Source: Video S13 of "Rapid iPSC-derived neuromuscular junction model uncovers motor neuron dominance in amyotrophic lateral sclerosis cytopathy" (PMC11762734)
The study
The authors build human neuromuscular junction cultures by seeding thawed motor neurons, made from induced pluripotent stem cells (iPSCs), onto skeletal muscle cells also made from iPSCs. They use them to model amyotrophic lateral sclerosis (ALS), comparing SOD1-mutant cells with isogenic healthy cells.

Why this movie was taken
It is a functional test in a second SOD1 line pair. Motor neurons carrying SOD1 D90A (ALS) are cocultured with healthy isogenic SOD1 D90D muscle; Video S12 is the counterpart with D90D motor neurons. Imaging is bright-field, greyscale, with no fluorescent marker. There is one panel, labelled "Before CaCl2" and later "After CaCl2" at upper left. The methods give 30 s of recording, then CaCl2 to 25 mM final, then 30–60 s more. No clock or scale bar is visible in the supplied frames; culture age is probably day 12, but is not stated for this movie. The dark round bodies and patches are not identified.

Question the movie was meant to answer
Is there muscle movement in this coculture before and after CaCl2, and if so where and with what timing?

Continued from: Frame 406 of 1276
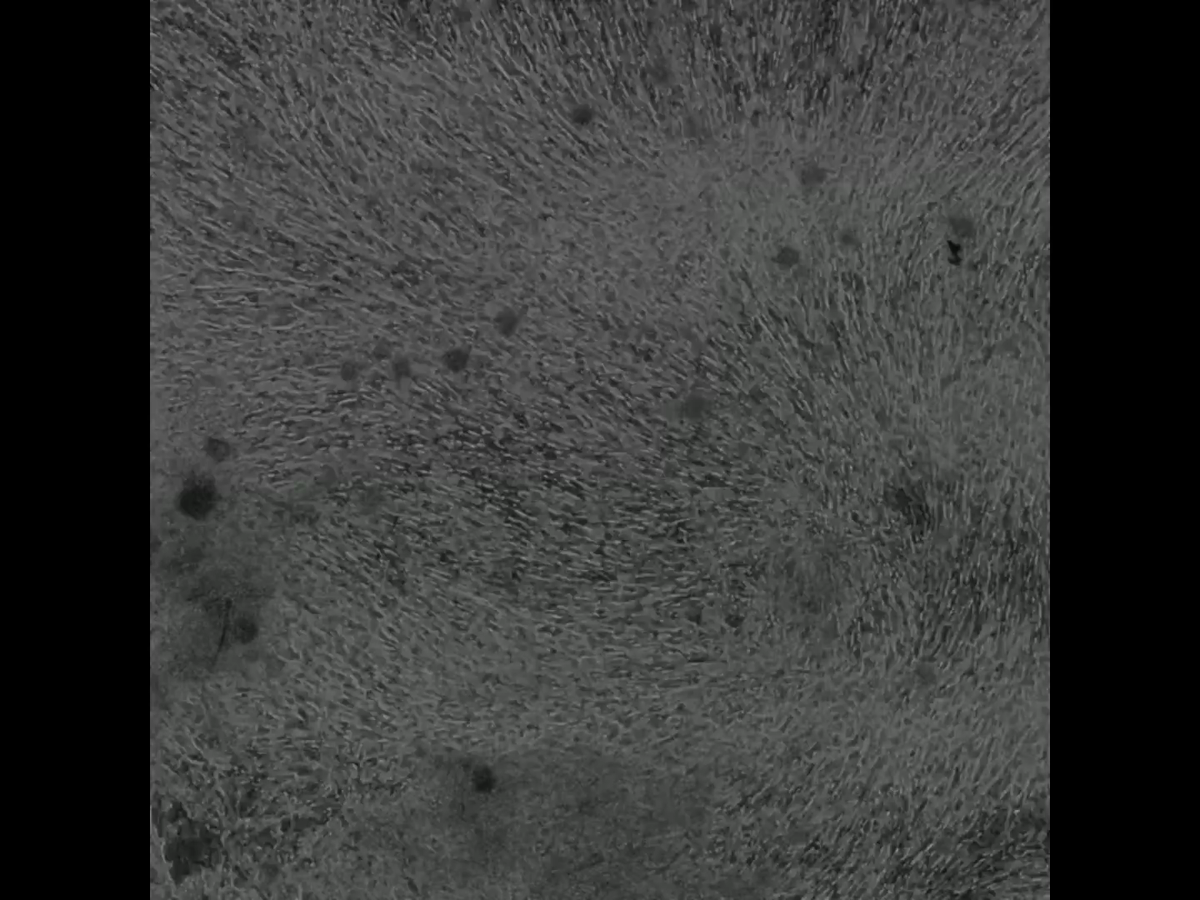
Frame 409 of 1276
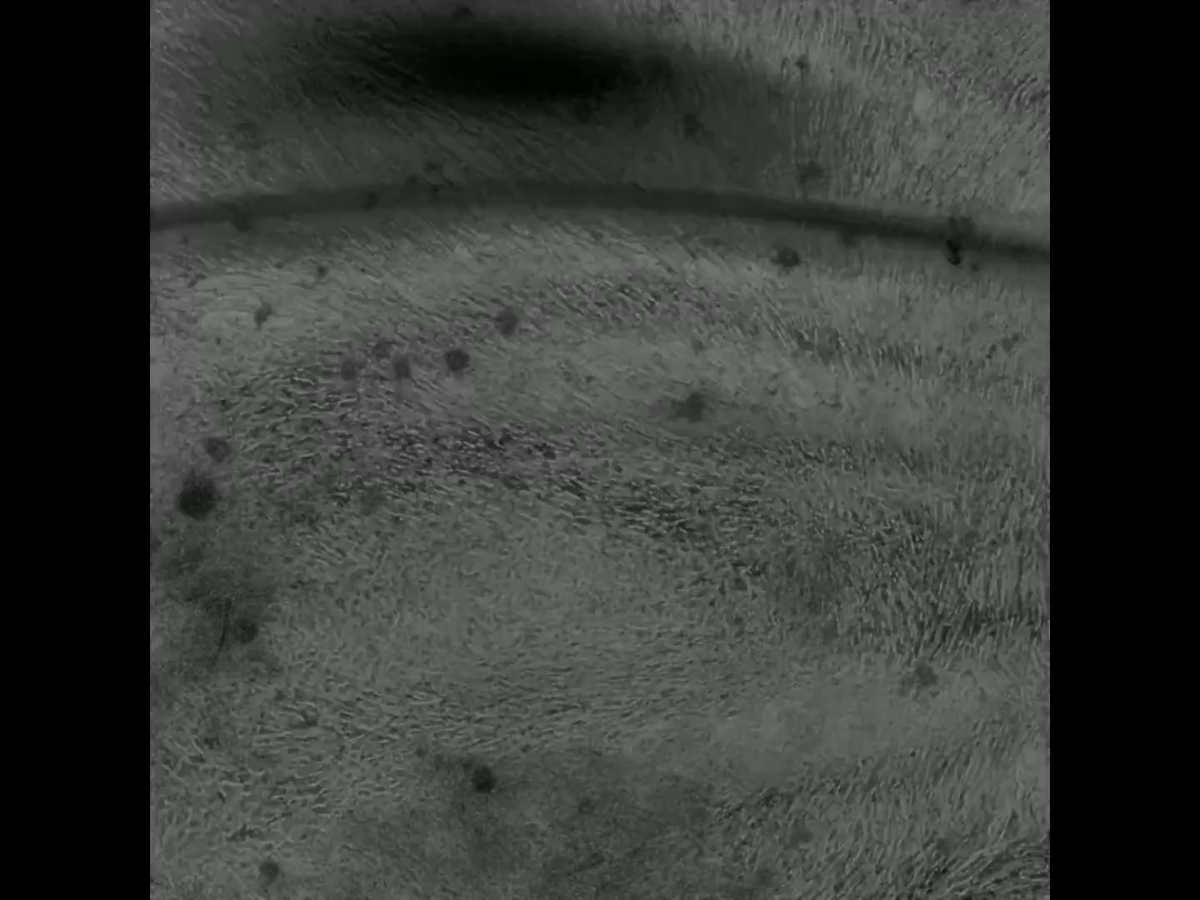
The muscle and its motor neurons are probably receiving the CaCl2 now. A smooth dark arc and a broad shadow cross domains whose fibres run in different directions, much like the arc that opened the disturbance, and no group of shortening myotubes would produce this. The edge of a liquid surface or a pipette tip, with waves spreading through the medium, fits better and strengthens the case for addition, though still no label confirms it.

The cells beneath seem mechanically quiet: the dark bodies on both sides of the arc hold their places, and the fibres passing under it keep their direction. The dark patch where domains converge fades along with the cell texture, further weakening it as a twitch.

Calcium probably reaches the cells unevenly, quickly where flow carries it and slowly where it must diffuse. Nerve terminals across the sheet may therefore sense the rise at different times, and a mechanical jolt from the fluid could also move cells. Early movement would be hard to credit to transmission.

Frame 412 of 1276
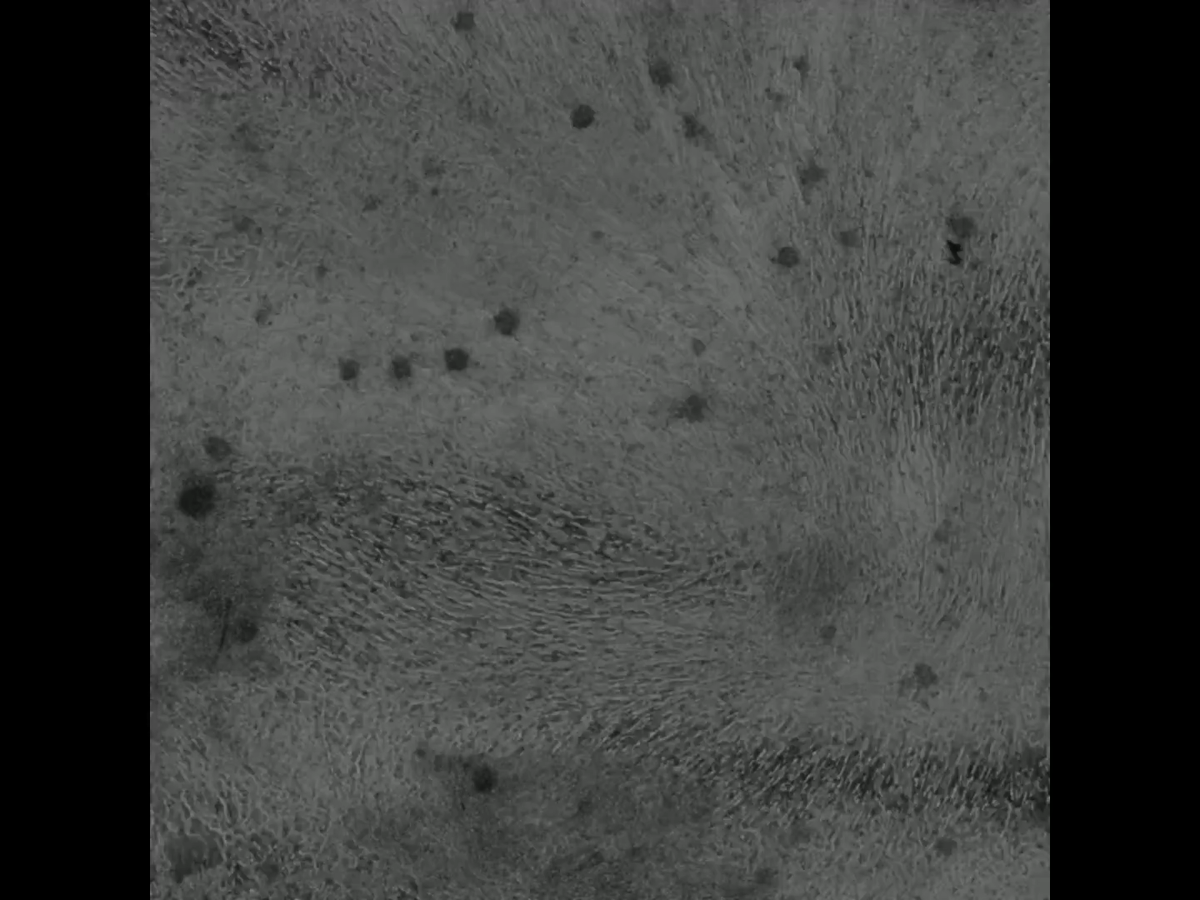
The muscle sheet still shows no contraction, and the culture appears to have come through the strongest disturbance in place. The arc and broad shadow vanish within two frames, exposing fibres with no sign of local bunching or tearing. That speed fits a moving liquid surface or a withdrawn pipette tip, so CaCl2 addition remains likely but unlabelled. Bands of strong fibre texture have shifted to other domains, probably because the medium is still rippling over unmoved cells.

The dark bodies sharpen almost where they were, including several the shadow had obscured. Holding position through probable fluid movement suggests that most are attached to the sheet or its matrix, which weakens my earlier idea of loose cells and makes them better markers for a later muscle pull.

If calcium has arrived, it should raise transmitter release per spike, but the motor neurons must still fire for evoked transmission. No such response is visible yet, and a small twitch could be masked.

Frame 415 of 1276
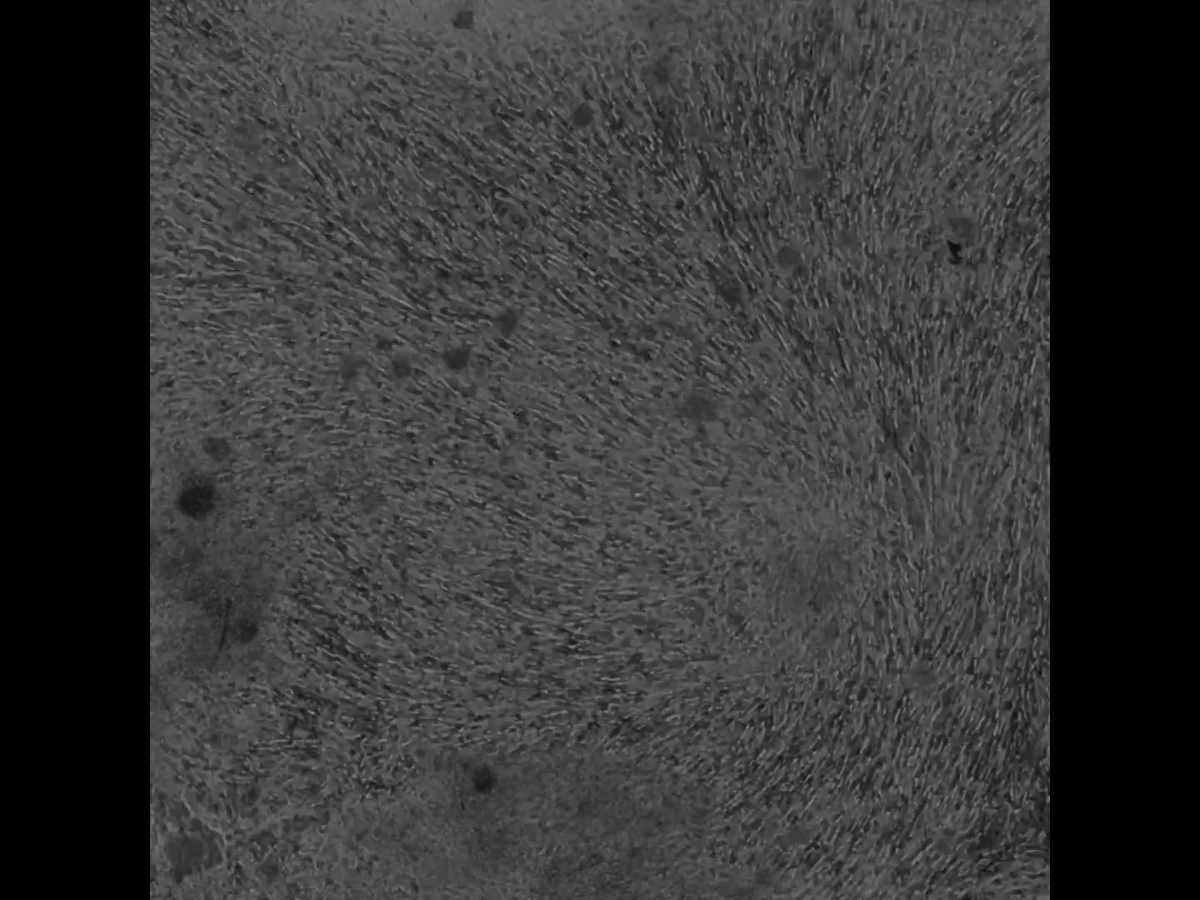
The muscle sheet again shows no contraction, and its fibres come back into view in nearly every domain at once, with their earlier curved and fanned layout. Most dark bodies fade almost in place, with no shared pull along the local fibre axis. Another exchange of contrast between sheet and bodies fits the medium's surface settling or rippling after the probable CaCl2 addition. Myotubes of such different orientation would be unlikely to relax together this fast.

The sheet looks continuous, with no new tear or retraction, so the probable addition has not visibly detached it. The dark patch where domains converge does not return with the fibre texture: its fibres now look almost as they did in the baseline. A lasting contracture or bunching of fibres there would have stayed dark, so the patch seems to depend on how light passes through the sheet.

If calcium has arrived, nerve terminals may be primed to release more acetylcholine per spike, but this still muscle gives no evidence of effective transmission yet.

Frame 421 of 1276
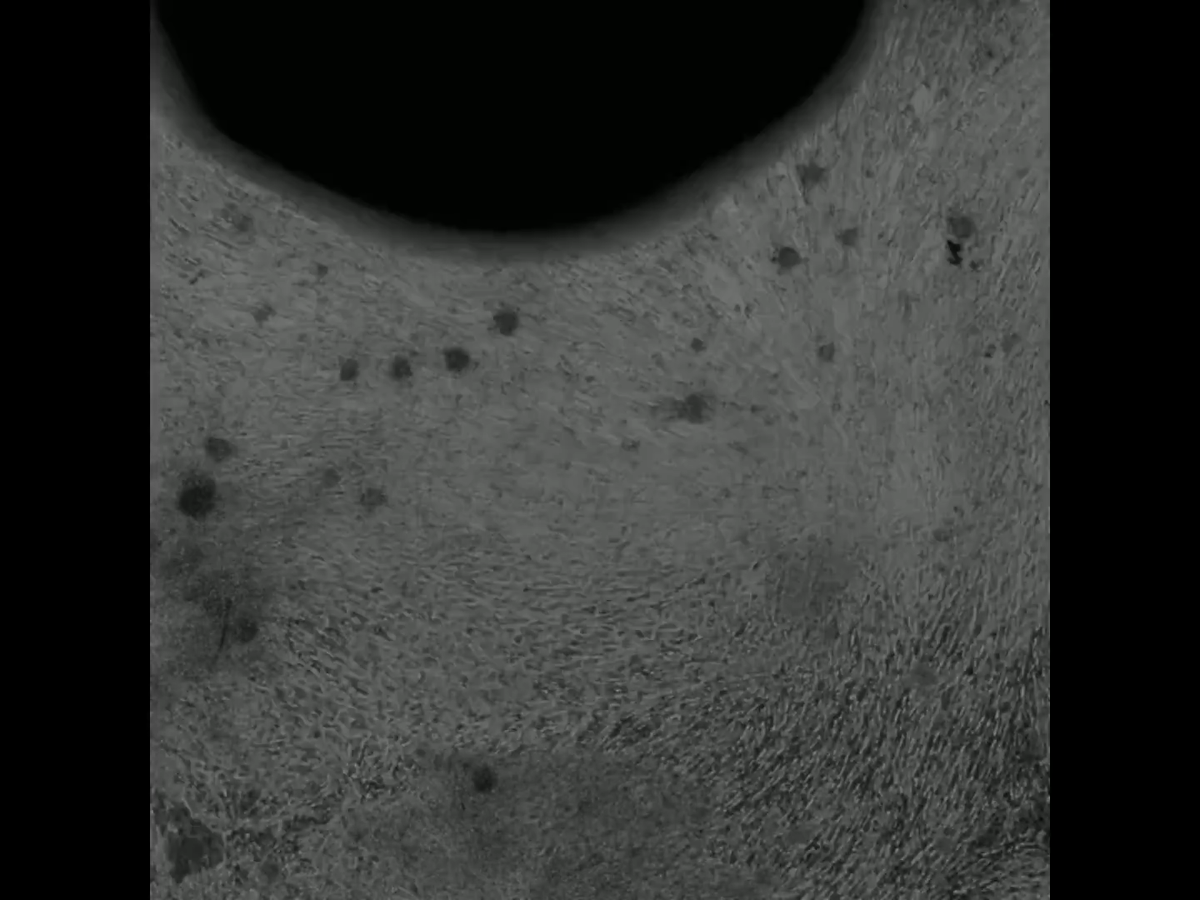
The muscle sheet is probably still not contracting, while liquid is being added above it. A smooth, opaque, rounded edge covers several muscle domains within about three frames, far faster than cells could move or die. A pipette tip, or the steep meniscus of a drop or bubble, fits best. This strengthens the case for CaCl2 addition, although no label confirms it.

Fibre texture is lost most around this object and persists in the most distant domains, as expected if a curved liquid surface is bending the light. The row of dark bodies close to the edge sharpens but keeps its spacing, so the fibres beneath show no measurable pull. The patch where domains converge darkens just before the object appears, then clears, repeating its earlier behaviour before a disturbance. That links it to the approaching liquid disturbance more than to a twitch.

Muscle under the object is hidden, so a local response there cannot be excluded.

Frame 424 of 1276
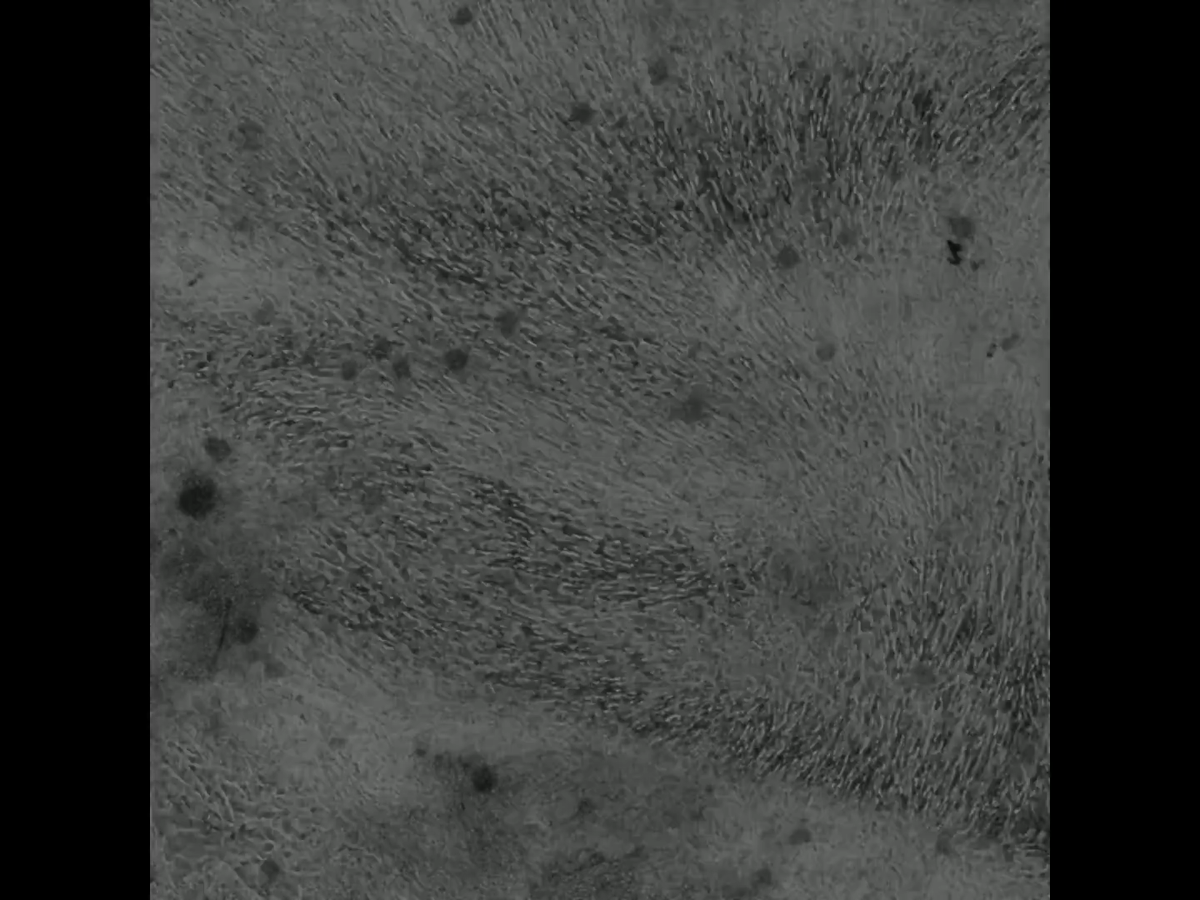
The muscle sheet that was hidden comes back into view with no lasting contraction, which narrows the gap left by the previous note. The opaque edge is gone within three frames, leaving continuous fibres in their curved layout with no bunching, tear or retraction. A twitch that relaxed while covered cannot be excluded. A withdrawn pipette tip or a passing drop or bubble explains this speed, so CaCl2 has probably been delivered, though still without a label.

The row of dark bodies keeps almost the same spacing while blurring. One extra body shows beside it again, against the fibres; it already sat there in the baseline, so it has come back into view and was not carried in by flow. Strong fibre texture returns in bands crossing several domains, as expected if the medium's surface is still rippling.

If calcium has arrived, it has not visibly thrown the muscle into contracture. Nerve terminals may still be waiting for mixing or for a motor neuron spike, so transmission remains untested.

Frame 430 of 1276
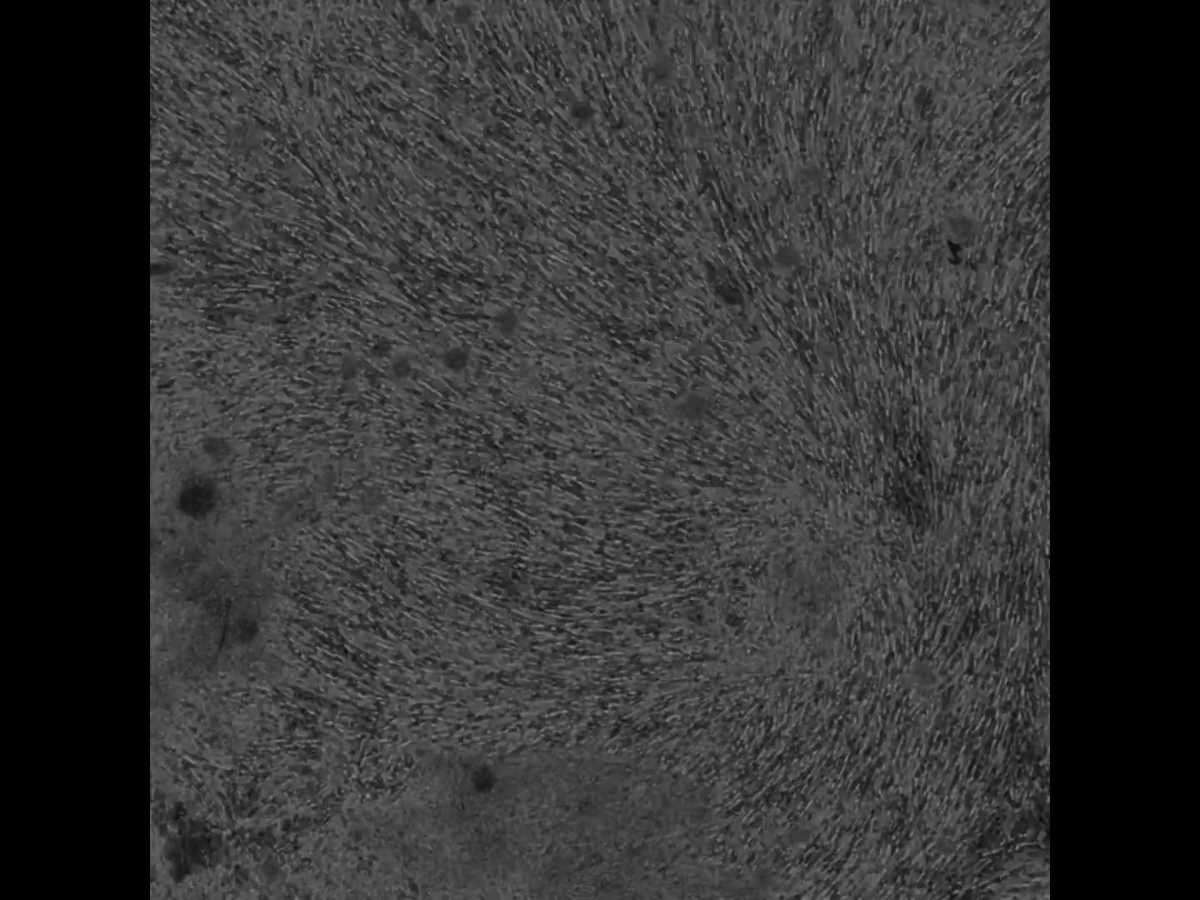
The muscle sheet shows no contraction as the medium above it appears to settle. Fibre texture returns first in the domains toward the far side and then across the remaining ones within a few frames, crossing fibres of very different orientation. Myotubes are largely separate electrical units, and each axon drives only those it contacts, so a front this smooth suits a levelling liquid surface better than spreading excitation or relaxation.

The dark bodies blur but move very little, with no shared pull along the fibres. The dark patch where domains converge, the one at the sheet's edge and the one in the open sheet all reappear with the texture, again suggesting fixed features in or near the muscle layer. The extra body beside the row fades and returns in place, so it was probably refocused, not carried in by flow.

The sheet remains continuous. With calcium exposure likely but unlabelled, this clearer view offers no evidence yet of nerve-driven shortening.

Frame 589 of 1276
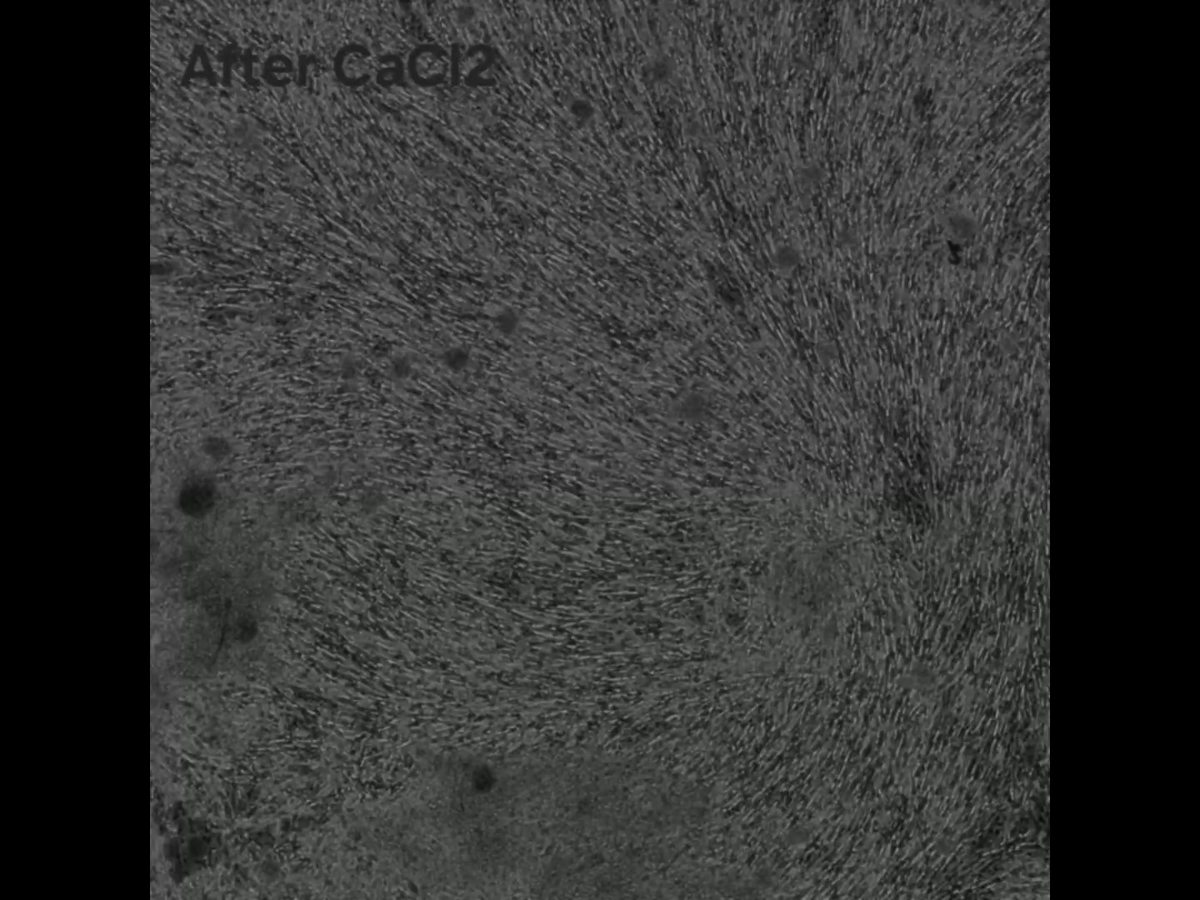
The muscle sheet stays almost mechanically quiet in calcium-raised medium. The "After CaCl2" label, present from about frame 490, now supports the earlier reading that the disturbances came from adding it. The surface settles, and over about 160 frames, probably several seconds, the fibres keep their spacing and curved layout with no twitch. Only at the edge of the view, above the large dark patch, does a small group of fibres begin to creep inward, so far by less than a fifth of one per cent of the width of the view. The dark patch where domains converge persists, but its darkness came and went with the light and is no evidence of contraction.

The D90D counterpart (Video S12) behaves very differently at this stage: about 200 frames after its disturbance begins, the muscle is contracting hard and tearing open. The same kind of muscle can therefore shorten in this test. More calcium raises acetylcholine release per spike but need not make the D90A motor neurons fire, and raised calcium lowers intrinsic excitability in other neurons (PMC8163501). Silent neurons, weak junctions or incomplete mixing could explain the quiet here.

